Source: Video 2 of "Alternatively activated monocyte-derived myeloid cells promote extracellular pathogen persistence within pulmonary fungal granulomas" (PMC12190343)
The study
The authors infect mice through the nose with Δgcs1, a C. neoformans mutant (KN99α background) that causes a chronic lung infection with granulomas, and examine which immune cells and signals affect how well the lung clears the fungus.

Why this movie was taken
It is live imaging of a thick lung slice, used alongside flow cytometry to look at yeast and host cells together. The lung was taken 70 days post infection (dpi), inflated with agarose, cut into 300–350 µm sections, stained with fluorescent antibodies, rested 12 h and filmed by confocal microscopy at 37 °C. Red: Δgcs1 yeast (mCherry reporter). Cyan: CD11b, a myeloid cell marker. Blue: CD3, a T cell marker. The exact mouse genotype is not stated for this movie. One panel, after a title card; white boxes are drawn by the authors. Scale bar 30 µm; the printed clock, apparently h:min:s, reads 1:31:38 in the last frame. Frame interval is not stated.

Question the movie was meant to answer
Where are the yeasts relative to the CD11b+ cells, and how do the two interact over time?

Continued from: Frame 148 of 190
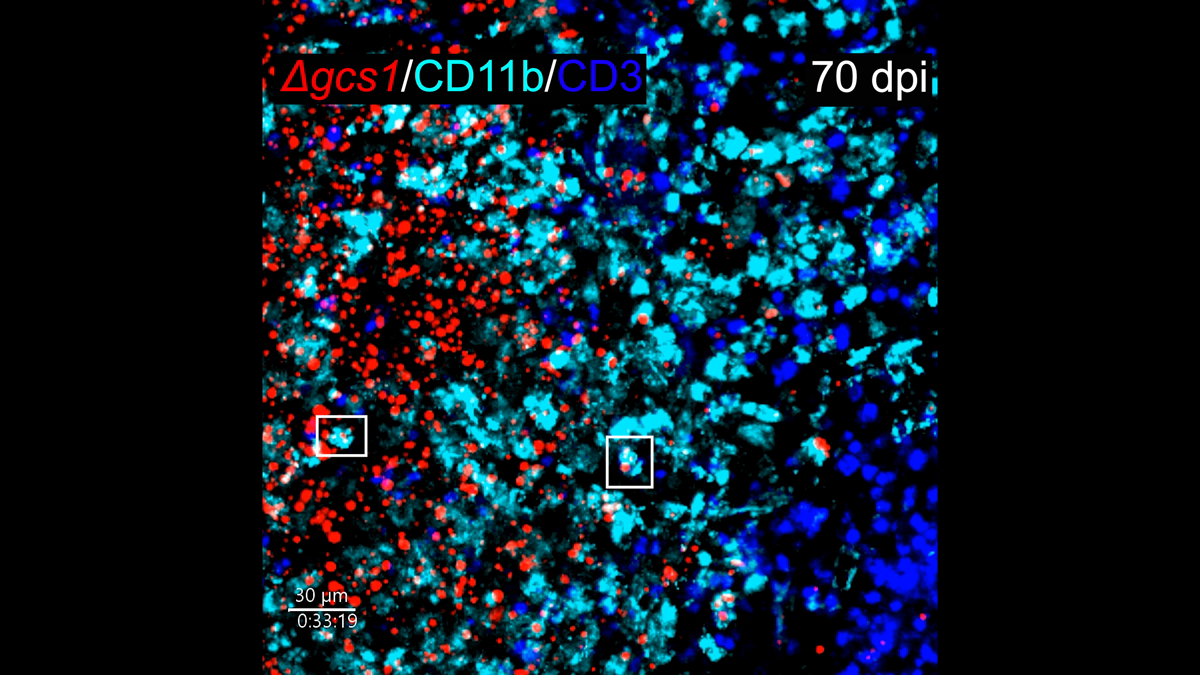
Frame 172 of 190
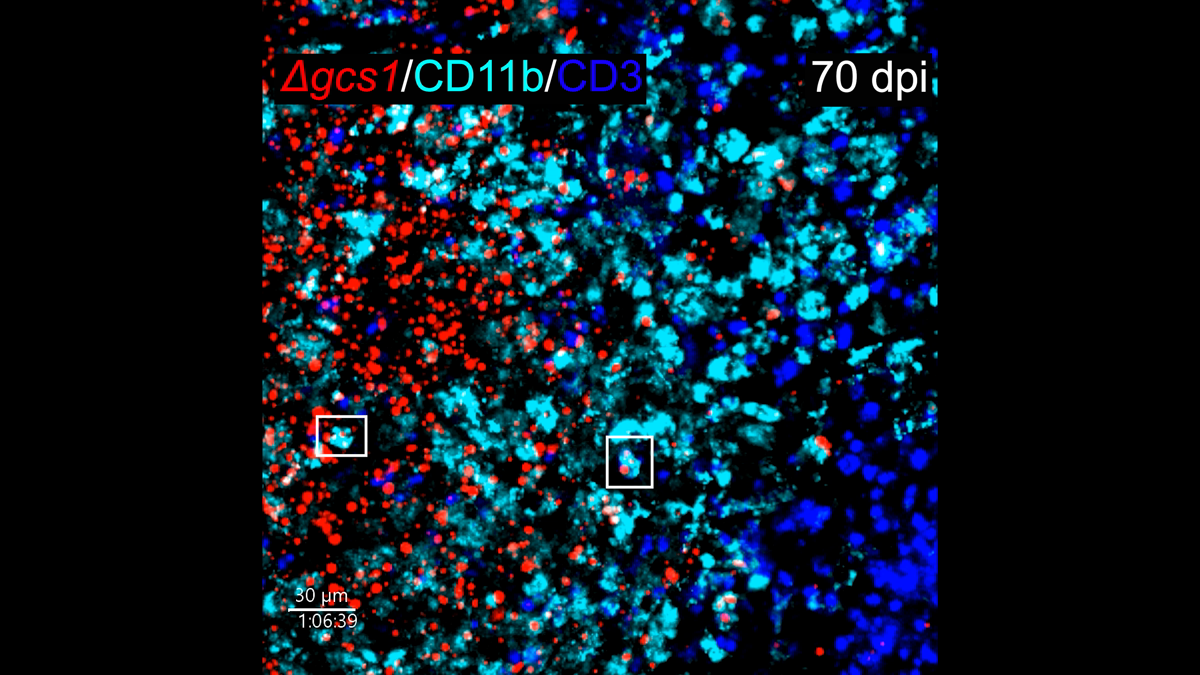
A CD11b+ cell in this granuloma-like region reels in a yeast and begins to cover it. Near the upper edge of the T cell side, a bright CD11b+ lobe beside the yeast joins an elongated cell, already yeast-bearing, at about 36–39 minutes, then draws into it. The yeast travels about 16 µm with the lobe, on average 0.5 µm/min and nearly 1 µm/min from 46 to 50 minutes. Nearby yeasts hardly shift, so tissue drift does not explain it. Cell retraction, probably through actin and myosin contraction, would pull bound cargo this way.

The yeast is left poorly covered by CD11b from 47 to 61 minutes, at the margin of the bright body, and regains strong overlap by 1:05. A gap opens between it and the granular CD11b+ cell on its other side. The bright cell may therefore be capturing a yeast, or taking one from its neighbour, but the lobe's owner and the yeast's depth are uncertain.

The two yeasts drawn to the dim cell moved about 6 µm further by 56 minutes, so hauling is not unique, though few yeasts travel this far. This motion makes general ill health of the slice a weaker explanation for the quiet T cells. In both boxes, the phagocytes keep their yeast, and the yeast-rich area stays essentially as dense as before.

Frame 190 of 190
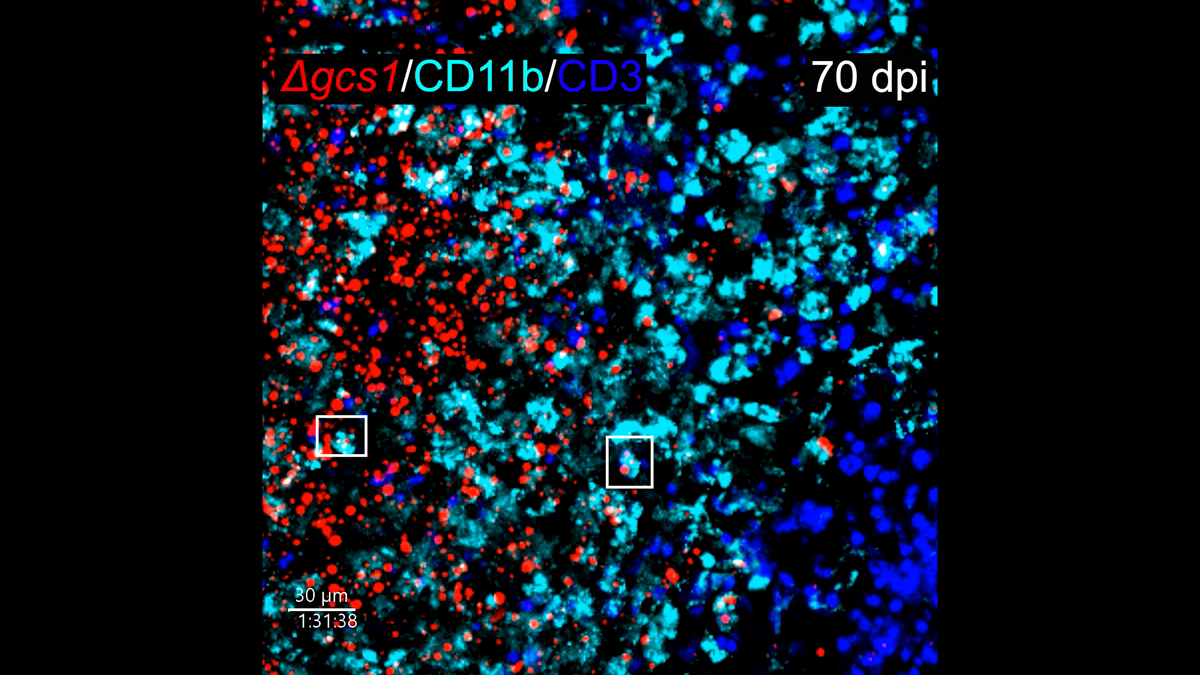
The phagocyte that hauled a yeast now closes around it, while the rest of the granuloma-like tissue ends much as it began. That yeast moves only about 4 µm more, so the retraction has slowed, but CD11b comes to ring almost all of it by about 1:25, against four-fifths at 1:06. Capture, inward pulling and progressive covering make this the best candidate for engulfment in the recording, although one focal plane cannot prove that the yeast is inside.

The central boxed phagocyte keeps its yeast at the same edge, and the yeast-capped cell near the T cell zone keeps its cap. Around 90 minutes of retention favours firm attachment or internalised cargo over chance overlap. The other boxed cell stays largely intact and draws away from the large yeasts beside it, carrying its smaller spots of yeast signal with it, including the one it had enclosed. That favours held cargo over chance overlap there too. CD11b labelling dims across the whole field, so slightly smaller CD11b outlines need not mean cells are shrinking.

Yeast, CD11b+ belt and T cell zone keep their places. A few yeasts are held or covered while most remain apart from clear CD11b signal, consistent with containment without fast clearance. Killing, T cell help and slow budding cannot be judged from these labels over this time.

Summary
In this lung, *Δgcs1* yeast persists beside phagocytes that can hold, move and occasionally seem to cover it but do not visibly clear it. CD11b+ cells must crawl to the yeast, which cannot move itself; T cells could help activate them, though no label reports that.

The first recording, labelled 40 dpi, spans 1:31. Most yeast sits in stable clusters with little CD11b, while scattered CD11b+ cells reshape, carry yeast and leave or re-enter the focal plane. One boxed cell keeps its yeasts throughout, another almost triples its yeast overlap in the first 55 minutes, and near the end an apparent single T cell crawls past a lone yeast.

The second, labelled 70 dpi, shows a different, granuloma-like field: abundant yeast, a CD11b+ belt infiltrating it, and a T cell zone. That layout holds from 0:00 to 1:31:38. Between about 0:33 and 1:06, one CD11b+ cell retracts and hauls a yeast about 16 µm, then rings it with CD11b by 1:25. Slow turnover of contacts is consistent with containment, but neither killing nor slow growth can be judged.

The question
The movie answers this partly. Location is fairly clear: at 40 dpi most yeasts lie in clusters or alone, and only about a tenth of the yeast area overlaps CD11b (frames 44–123). At 70 dpi yeasts concentrate on one side of the CD11b+ belt and mix into it, with overlap only just above chance (frames 124–190).

Interaction over time is mainly retention, carrying and reshaping. Three uptake-like events stand out: growing overlap at the upper-left cluster (frames 50–91), a CD11b margin closing past a yeast spot in the left box (frames 144–147), and hauling followed by covering (frames 148–190). Frames 67 and 85 are corrupted and should not be used for timing. "Rare phagocytosis" is therefore plausible, but a single plane cannot separate internalised yeast from attached or overlying yeast.

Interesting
1. A CD11b+ cell hauls a yeast and then surrounds it at 70 dpi, and another cell draws in two more. Phagocytes may rearrange yeast within granulomas, or take it from one another; macrophage-to-macrophage transfer of *Cryptococcus* is known (PMC9302974). I am fairly confident yeast and cell move together, but not that the yeast is inside. Z-stacks with a membrane dye and an outside-only capsule antibody would test this; blocking actin or myosin should stop the hauling.

2. Compact clusters at 40 dpi carry little CD11b. In the authors' companion 40 dpi movie, clusters sit among alveolar vessels and airspaces, mostly without CD11b or CX3CR1 signal on them. They could be yeast inside resident alveolar macrophages, or daughters held together by matrix. The pattern is clear, its cause uncertain. Staining Siglec-F and CD11c with capsule would distinguish these, and mixing two differently labelled yeast strains would show whether clusters are clonal.

3. T cells at 70 dpi mostly stay put, whereas one at 40 dpi crawls at 5–6 µm/min. Local antigen recognition, crowding or slice health could explain it. Confidence is low, with one field per age. Tracking T cells across several mice, with MHC-II blockade and a viability dye, would help.

